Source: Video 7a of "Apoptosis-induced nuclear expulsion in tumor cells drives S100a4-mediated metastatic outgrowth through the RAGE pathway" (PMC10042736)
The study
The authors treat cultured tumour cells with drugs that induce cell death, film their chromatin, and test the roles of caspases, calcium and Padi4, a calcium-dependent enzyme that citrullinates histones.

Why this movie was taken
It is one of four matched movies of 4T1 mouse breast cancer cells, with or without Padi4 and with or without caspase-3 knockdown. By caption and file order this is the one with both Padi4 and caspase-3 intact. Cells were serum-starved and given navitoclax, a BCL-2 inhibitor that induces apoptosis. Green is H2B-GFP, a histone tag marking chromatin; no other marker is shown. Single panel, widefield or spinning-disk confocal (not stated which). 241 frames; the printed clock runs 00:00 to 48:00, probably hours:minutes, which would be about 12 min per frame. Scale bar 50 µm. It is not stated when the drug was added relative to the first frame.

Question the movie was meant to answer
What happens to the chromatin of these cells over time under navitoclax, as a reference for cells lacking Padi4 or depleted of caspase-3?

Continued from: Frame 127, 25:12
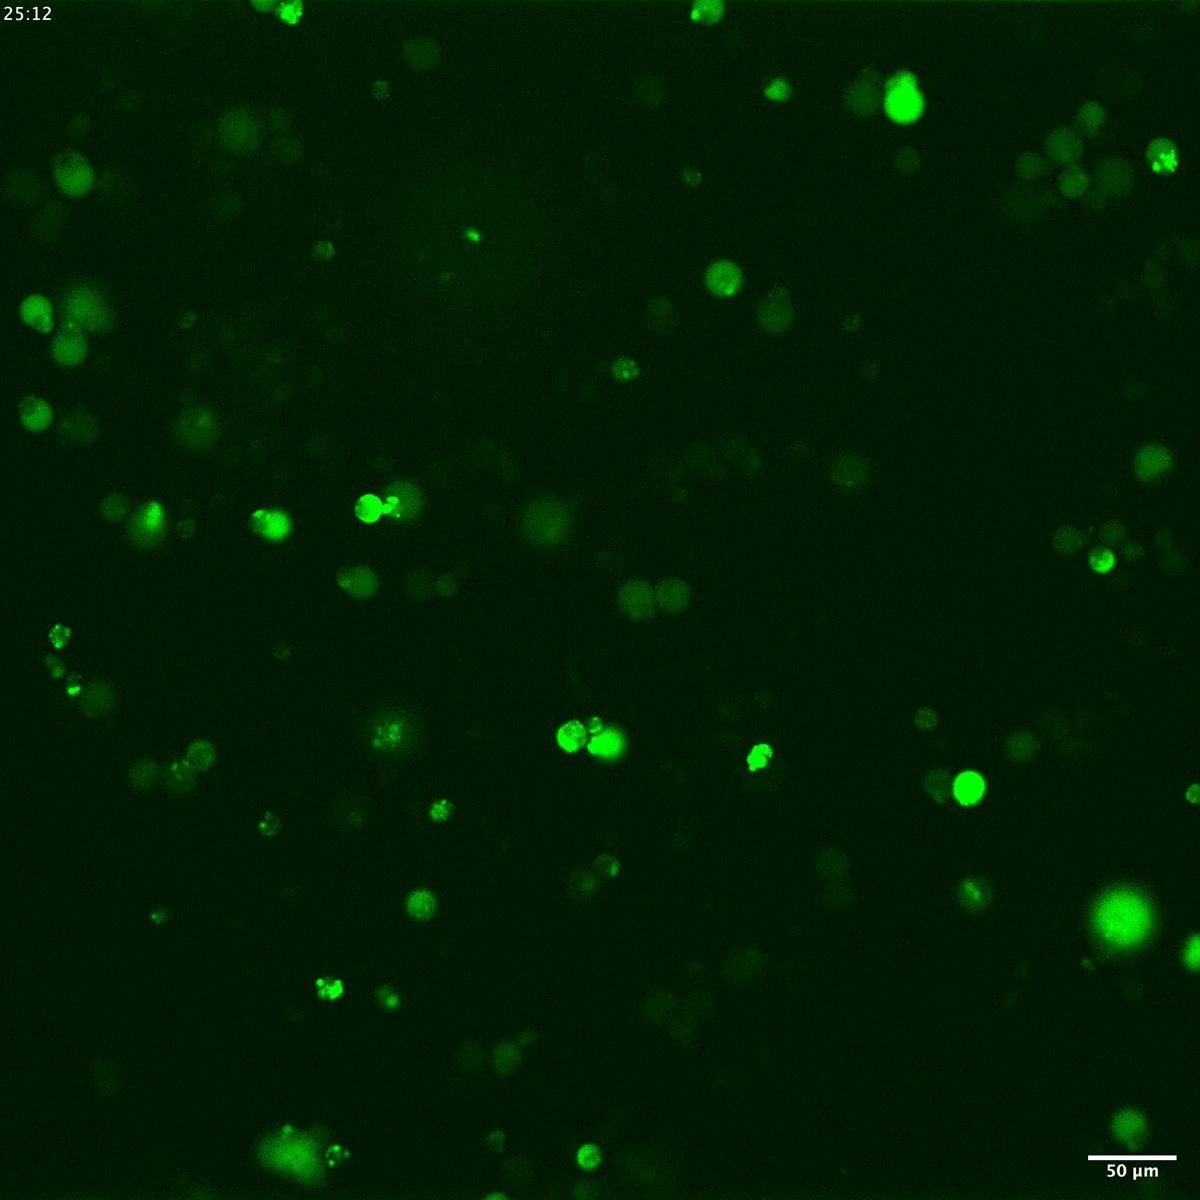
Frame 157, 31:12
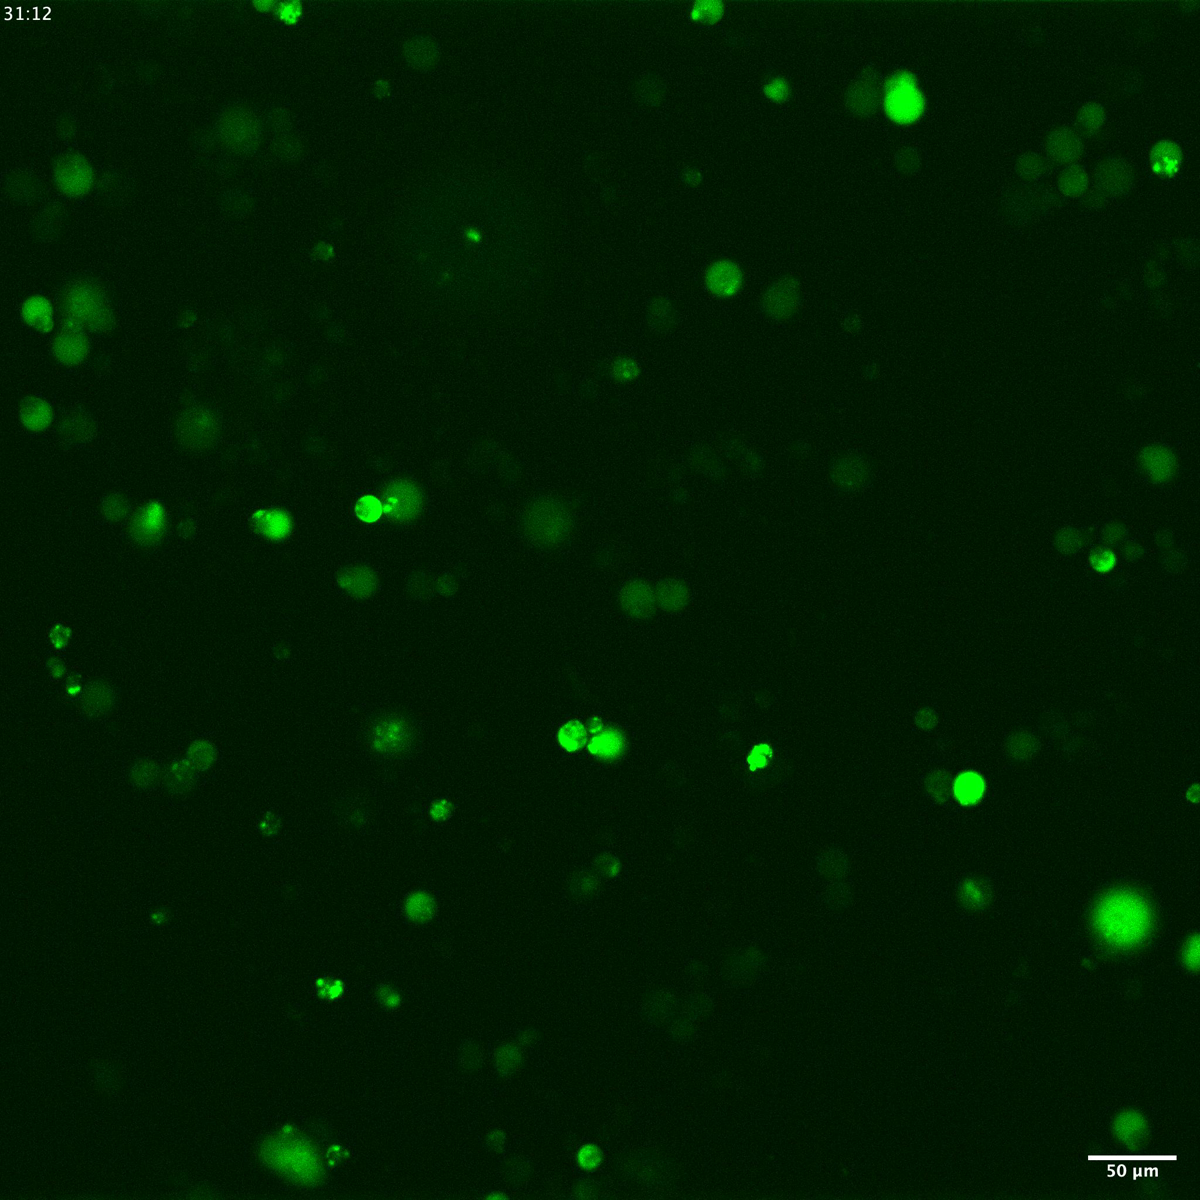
The dying population has almost stopped changing: over these six hours I see no new nuclear fragmentation, no clear new unpacking and no new chromatin release. Swollen bodies, beaded nuclei and partly unpacked cells, including the speckled haze left of the central clump, keep their form and most of their H2B signal. Most cells have therefore probably lost the ATP, ion gradients and enzyme activity needed for further remodelling. Beads that persist this long may have missed the window in which calcium-activated Padi4 or swelling could loosen them, but H2B cannot show which.

Small changes continue. The large mass near the lower left goes from an uneven, hazy outline to a smoother oval, and in the touching pair the beads beside the swollen ball shrink somewhat. Slow settling or rotation could explain both as well as further unpacking.

The H2B balls and the first halo persist, so dispersed chromatin, whether expelled or still inside a bleb, need not spread further even many hours later.

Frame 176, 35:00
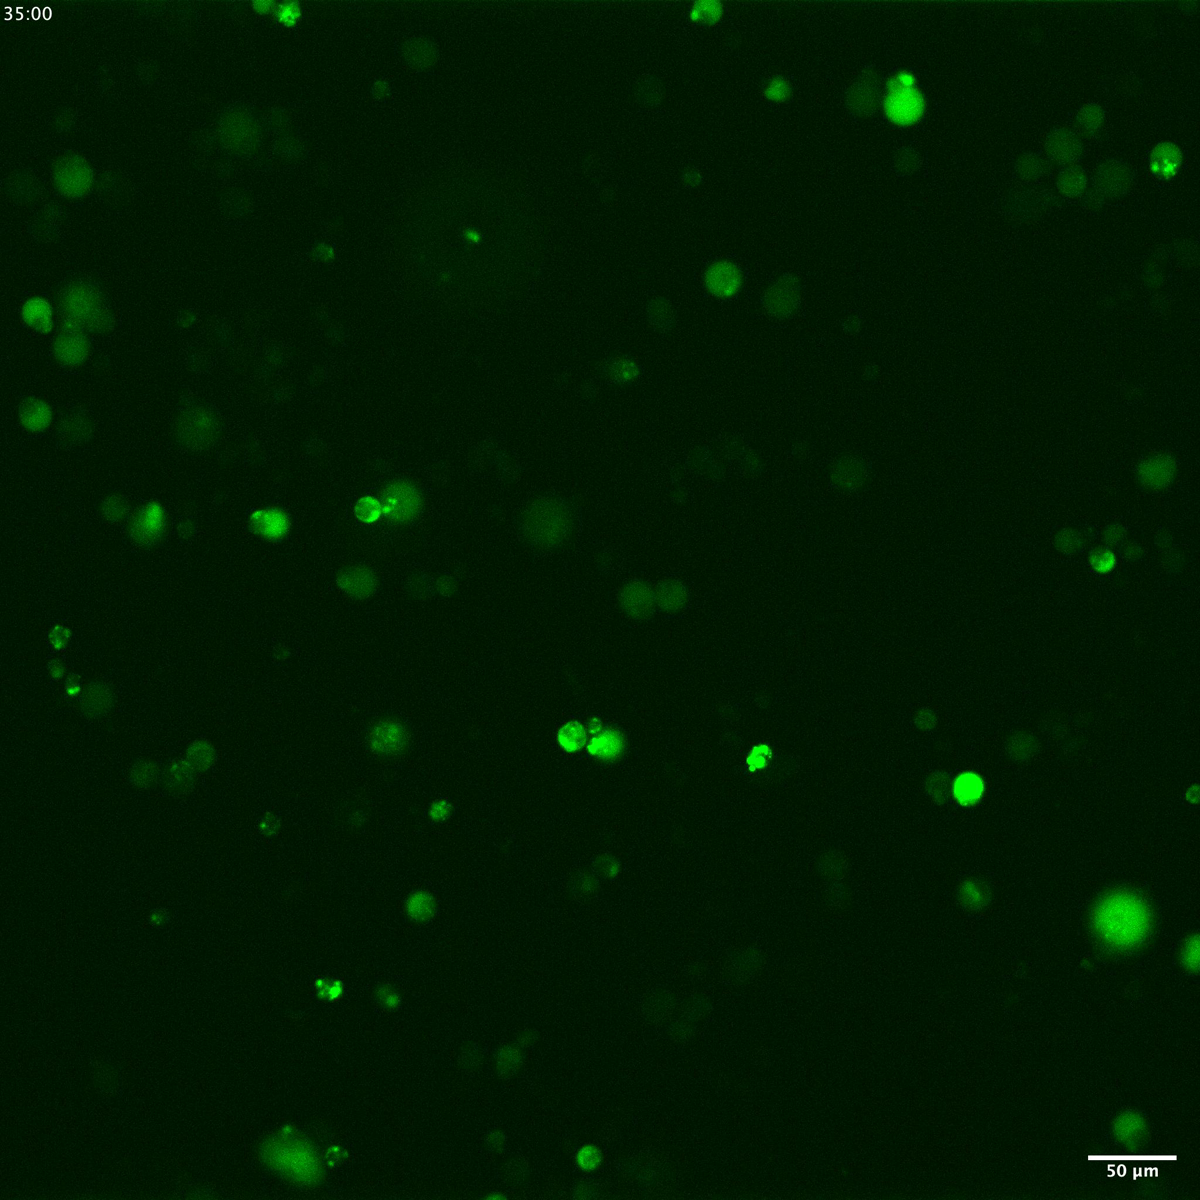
One dead or dying cell abruptly begins to lose H2B while most others hold their form, so my view that the population had nearly stopped needs slight softening. In the touching pair left of centre, the bright member, the one that opened near 09:36, holds its signal through 34:36. By 35:00 it has lost about a quarter to a third and is mottled with a dark patch, while its swollen partner keeps its form. Most other cells dim by only about a fifth over these four hours, gradually and together, as illumination or focus would do. The sudden loss in this one cell is therefore its own: histone or cut chromatin may have leaked through a failing membrane, though rotation could expose a less dense face.

The small speckled cell above the field's centre shows a faint H2B haze to one side, but that side gains no signal once the general dimming is allowed for, so fresh escape of chromatin is doubtful. The speckled haze left of the central clump becomes a rounder, more even body. Its remaining beads may be loosening, or it may be settling into focus.

Most cells and the first halo barely change, suggesting that late changes reflect passive membrane and chromatin decay more than active apoptosis. Residual Padi4 activity cannot be excluded.

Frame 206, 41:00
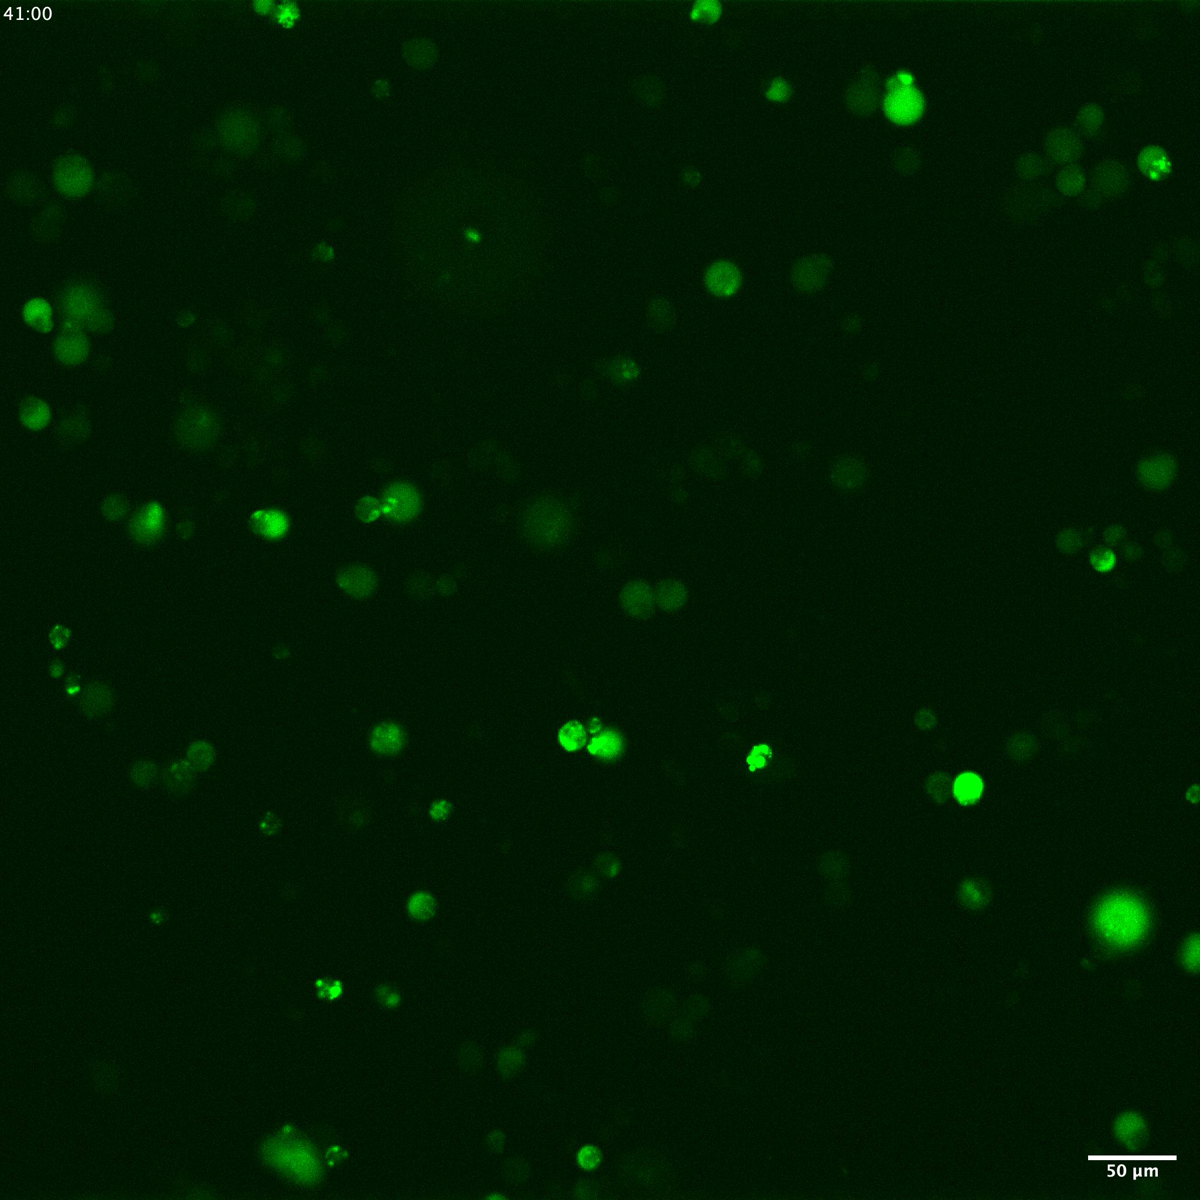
Most of these dead or dying cells hold their chromatin state, but one loses H2B very quickly. In the touching pair left of centre, the bright member drops to about 40% of its earlier signal by 35:12, roughly half an hour after the loss began, becomes faint and patchy, and then barely changes for almost six hours. It does not visibly enlarge, so dilution by swelling is unlikely, and the lasting loss makes my rotation alternative weaker. Its membranes probably became permeable, letting soluble histone or cut chromatin escape while less soluble patches stayed behind. A sudden drop that then stops fits one rupture, not slow decay.

The speckled body left of the central clump gradually becomes a more even sphere, nearly 20 µm wide, with a clearer edge. Its beads may be loosening slowly, although settling into focus could contribute; the new outline weakens my earlier suggestion of leakage there.

A dim cell near the upper centre shifts by about 20 µm, consistent with weak attachment. Swollen balls, resistant beads and the first halo otherwise persist, with no new broad release.

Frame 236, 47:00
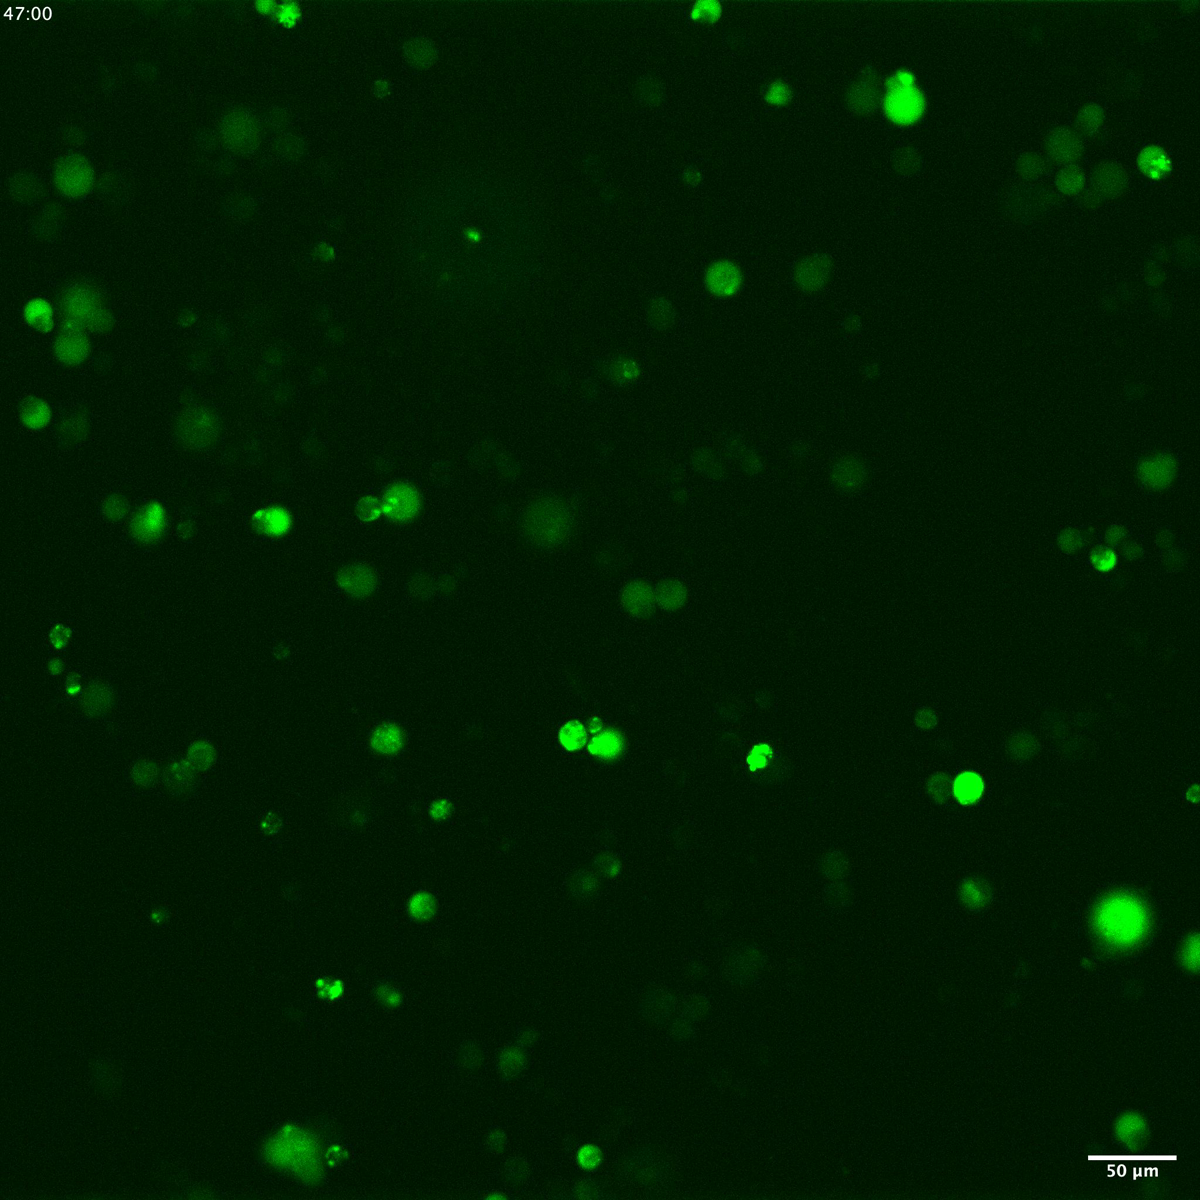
The dead cells have essentially reached a chromatin end state: over these six hours I see no new fragmentation, unpacking or release. Swollen H2B balls keep their size, beaded nuclei keep their beads, and the patchy remnant in the touching pair left of centre loses no more H2B. That stability suggests its soluble histone or cut chromatin had already escaped, leaving an insoluble residue. The even sphere left of the central clump also keeps its small specks, so its unpacking has stalled short of completion. The whole field brightens by about a fifth, all cells together, which is imaging rather than new chromatin signal.

The one clear change is in the large mass near the lower left, which turns from a smooth oval into a lobed outline around 43:36–44:00 and stays so. Its brightness only follows the rest of the field, so rotation or sagging of a dead cell or cluster is likelier than renewed contraction. This weakens unpacking as the reason it smoothed earlier.

The first halo remains faintly visible around its remnant, still consistent with tethered chromatin. This movie alone cannot assign these fates to Padi4 or caspase-3.

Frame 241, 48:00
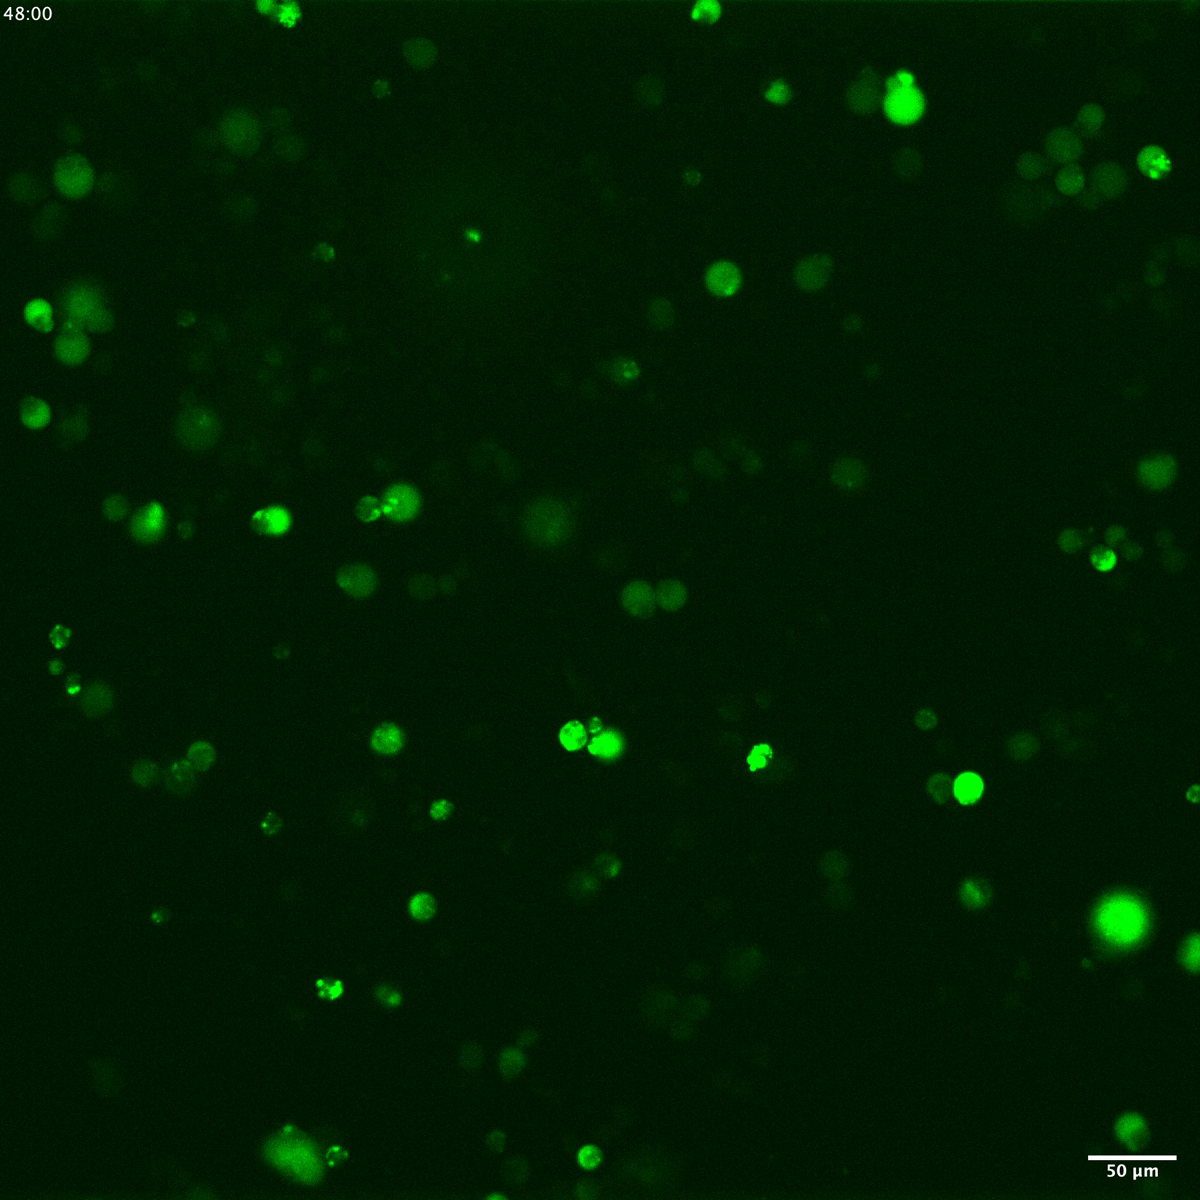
The dead cells hold their end state through the last hour: I see no new fragmentation, unpacking or release. H2B balls, beaded nuclei and the patchy remnant in the touching pair left of centre keep their form and signal, as expected once ATP, ion gradients and most enzyme activity are gone. The large mass near the lower left goes from lobed back to a smoother oval by 47:12 at similar brightness; this reversal further supports rotation or sagging over renewed contraction.

Over the whole movie, cells fragmented their nuclei asynchronously, mostly in the first hours, and many then unpacked the fragments into a smooth ball, often bulging to one side of leftover beads. In a companion navitoclax movie that also shows the cell bodies, such balls lie outside the shrunken cell, so nuclear expulsion was probably common here. Others kept beads or lost H2B. Only one burst spread into a broad halo, which remains faintly visible. Loss of membrane control with calcium entry, perhaps activating Padi4, could explain the second stage, but H2B reports neither calcium nor citrullination. The matched fields support a role for both enzymes: beads formed but few balls followed without Padi4, and both were rare with caspase-3 knocked down.

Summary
The 00:00 frame is an exact copy of the 48:00 frame, so the usable baseline is 00:12, when most 4T1 nuclei were compact and smooth.

From other work, navitoclax frees BAX and BAK, mitochondria leak cytochrome c, and caspases then drive chromatin cutting, lamin cleavage and contraction. Here, nuclei broke into lumps and beads cell by cell, mostly between 00:24 and about 03:00. One cell instead spread its chromatin into a halo nearly 100 µm wide by 00:24.

A second stage followed: dense pieces gave way to smooth H2B balls, often 15–25 µm wide and in several cells bulging beside leftover beads. It began at 01:12–02:36, dominated from about 05:00 to 10:00, and slowed by 25:12. In the same paper's navitoclax movie of 4T1 cells with transmitted light, such balls sit outside the blebbed, granular cell body, sometimes with a thin rim. This stage is therefore probably the Padi4-dependent nuclear expulsion described for tumour cells (PMC12317086), not just swelling inside an intact cell. A few balls shrank again, and some cells kept beads or lost H2B. Little changed after 36:00.

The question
With Padi4 and caspase-3 presumed intact, chromatin under navitoclax usually fragments first, then in many cells opens into a dispersed ball that holds together for many hours. Objects at least 14 µm wide at half height rose from 11 of 105 at 00:12 to 36 of 99 at 25:12. Fragmented nuclei dominate at 01:12; 06:36 shows beads and balls together; 25:12 and 48:00 show many dispersed balls with some resistant pieces.

The matched movies make this a useful reference. The field lacking Padi4 but with caspase-3 fragments into beads, yet few wide objects form (7 of 67 at 00:12, 6 of 70 at 25:12). The fields with caspase-3 knocked down mostly keep compact nuclei, with Padi4 (1 of 60, then 4 of 74) or without it (2 of 67, then 1 of 81). This fits caspase-3 acting before fragmentation and Padi4 being needed for most of the later opening.

The comparison is one field each, with genotype taken from caption order and different display scaling. Drug timing is unknown, focus affects apparent size, and H2B-GFP reports neither citrullination, calcium, caspase activity nor membrane integrity.

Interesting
1. The delay from fragmentation to opening ranges from under an hour to most of a day. Two touching cells opened about eleven hours apart (09:36 and about 20:24). Each cell may lose membrane and calcium control at its own time. I am fairly sure of the spread, not the cause. Filming a calcium sensor and a membrane-impermeant DNA dye with H2B would test it, with gasdermin E or NINJ1 loss to probe the membrane step.

2. Dense pieces persist inside or beside dispersed chromatin for many hours. They could be heterochromatin or chromatin that escaped citrullination. I am fairly sure they persist, though not of their nature. Staining for citrullinated H3 and H3K9me3 in the filmed cells would help.

3. The early halo stays in place for nearly 48 hours, whereas one cell of the pair left of centre, already opened at 09:36, loses about 60% of its H2B in under an hour (34:36–35:12). Tethered long DNA versus soluble cut chromatin, or the rupture of a membrane around the ball, could explain this. Confidence is moderate, from one example of each. DNase addition, DNA and membrane staining, and CAD knockout would test it.

